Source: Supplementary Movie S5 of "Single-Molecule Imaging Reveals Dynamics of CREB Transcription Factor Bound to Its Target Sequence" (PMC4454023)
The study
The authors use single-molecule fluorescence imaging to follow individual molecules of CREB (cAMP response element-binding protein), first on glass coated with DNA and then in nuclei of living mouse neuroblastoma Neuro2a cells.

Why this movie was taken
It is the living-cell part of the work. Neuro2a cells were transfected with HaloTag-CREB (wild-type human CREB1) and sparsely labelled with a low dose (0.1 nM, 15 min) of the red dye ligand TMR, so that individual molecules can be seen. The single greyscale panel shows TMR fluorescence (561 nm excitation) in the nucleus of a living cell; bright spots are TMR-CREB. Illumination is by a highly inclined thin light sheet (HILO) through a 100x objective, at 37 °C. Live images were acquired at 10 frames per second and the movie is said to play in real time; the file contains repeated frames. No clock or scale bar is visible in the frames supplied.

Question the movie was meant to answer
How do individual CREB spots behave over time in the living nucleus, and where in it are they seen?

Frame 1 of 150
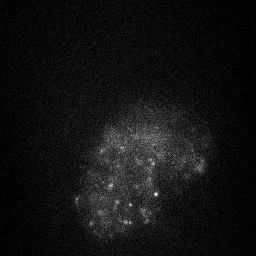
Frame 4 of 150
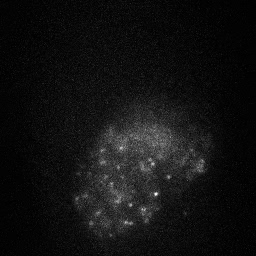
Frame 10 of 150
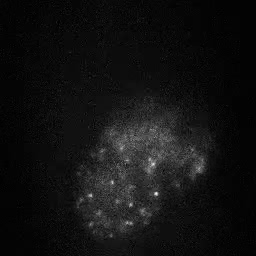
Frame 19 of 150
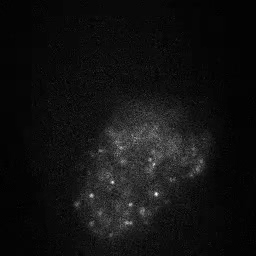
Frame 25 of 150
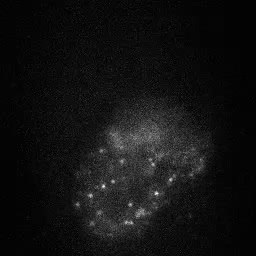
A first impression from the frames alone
One zone seems never to empty, yet never settles into a single held molecule. In almost every supplied frame CREB signal is present in this small zone, but its form keeps changing: a patch or loose pair (1-25), a very bright spot (30-31), a dim patch (34-51), a broad bright patch (64), a compact spot with a neighbour (67-72), an elongated patch (88), a compact spot (98-102), an extended cluster (125-131), and two close peaks (146-149). The notes report these as separate captures. Seen together, they suggest one confinement zone through which several molecules pass, unlike the steady point-like sites. Out-of-focus chromatin-bound molecules flickering into view could look similar.

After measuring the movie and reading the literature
A blurred, steady CREB spot with passing neighbours
In this one cell, the patch that seemed to keep changing behaves like one slightly blurred CREB spot that stays put for the whole five-second movie, while other molecules briefly appear beside or over it.

First, what could not be tested: depth, molecule number and binding. This is one zone in one nucleus for five seconds, and no other supplied movie shows a nucleus.

A CREB spot that stays put is normally read as a molecule held on chromatin, and haze as molecules moving too fast to image. The first reader proposed a third behaviour: a zone always containing CREB but never holding a molecule still.

The zone does stay filled, in 51 of 51 distinct images. But 7 of 9 other bright sites in this nucleus are also never empty, so continuous occupancy is not special.

The second half fails. A single track sits at one position in images 0-49, among 13 such long tracks. The brightest peak stays within about 0.3 um in 98% of images; its wander, 1.1 px, matches seven steady sites (0.7-1.3). In 17 of 18 images from about frame 67 to 118 it is fairly compact.

The decisive control was to add a constant, blurred artificial spot to 12 quiet places in the same movie. The real background made these spots appear to flicker, widen and shift too; all nine measures of the zone fell within their range. Molecules shuffling through a simulated half-micron trap never matched: 0 of 24 runs wandered or jumped as little.

Several measurements lean the other way. The zone lies near the restless end of that static range, has more brief events than 94% of random points, and its width follows one of eight other sites. Its light exceeds several sharp spots, but one sharp site is nearly as bright, so it cannot count molecules.

Much of the apparent change has visible neighbours: a blob 5 px below at first, a spot at (150, 212) for about 2.7 s, light 7-8 px away near frame 125, and one strong flash at frames 28-33.

The best account is therefore one or a few fixed emitters, slightly blurred, with passers-by (about 75%). Fixed position is seen; defocus and chromatin binding are inferred. A site under about 250 nm where molecules replace one another is not excluded.

The paper already reports CREB held for seconds and recurring at restricted places; Fig. 4a shows the patch without comment, and Figs S3-S5 add residence and mobility data but no positions. Trapping zones and clusters are shown for other factors with 3D or fast tracking. Nothing new is established; this is an ordinary persistent spot, overread from stills.

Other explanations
1. About 0.5 um trap with molecules shuffling through: about 4%. For: high event count, partly at the rim. Against: 0 of 24 inserted simulations reach the zone's low spread and single jump.

2. Small site (about 250 nm radius or less) with molecules replacing one another, i.e. a hot point in the paper's sense: about 15%. For: simulated position spread (0.8-1.5 px) and jumps (0-5) cover the zone. Against: with sharp molecules the median width is 1.5-1.9 px against 2.04, and width IQR at most 0.69 against 0.85. Blurred molecules in such a site were not simulated and would weaken this; so it is disfavoured, not excluded.

3. Focus change: shared drift about 3%. Zone width does not follow 7 of 8 sites (r -0.12 to 0.17), but it does track s152 (0.52). Local z movement of this spot alone is untestable and is compatible with the best account.

4. Noise, compression or repeated frames alone: about 2%. Each repeated image was averaged once; flash misfit 17.9 against simulated maximum 1.36.

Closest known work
Nearest: PMC4454023 (source, opened). Same protein and cell type; reports CREB held for seconds and returning to fixed places. Differs only in not describing this patch. What is left as new: nothing established.

PMC4381973 (Sox2 clusters, passages opened): 3D clusters of stable binding sites mapped over many minutes; the test this movie cannot make.

PMC10575952 (p53, passages opened): transient trapping at about 100-300 nm, "guided exploration", from tens of thousands of step angles. Same idea as the first reader's; different evidence.

PMC4095940 (c-Myc and P-TEFb, passages opened): local exploration and trap models from step angles.

PMC9090491 (SRF, passages opened): clusters of long-bound molecules. PMC11565389 (CREB imaging protocol, passages opened): same method; no such zone in the passages read.

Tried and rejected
- Zone as a magnet for separate arrivals: only one track of two or more images is centred within 6 px, 15th percentile of random points.
- High event count as trapping: 43 (97%), or 38 (94%) when noise-normalised. Suggestive, against my reading, but many are rim positions.
- Brightness as a molecule count: sharp site s156 is nearly as bright, so dropped.
- Common focus drift: 7 of 8 width correlations near zero, one 0.52.
- Matching Fig. 4e: registration ambiguous.
- Image-to-image correlation of core brightness: 0.38, inside the static range and both small-trap ranges, so not discriminating.
- First simulations on flat background made a static spot look too still (0-0.2 px); replaced by spots inserted in the real background.

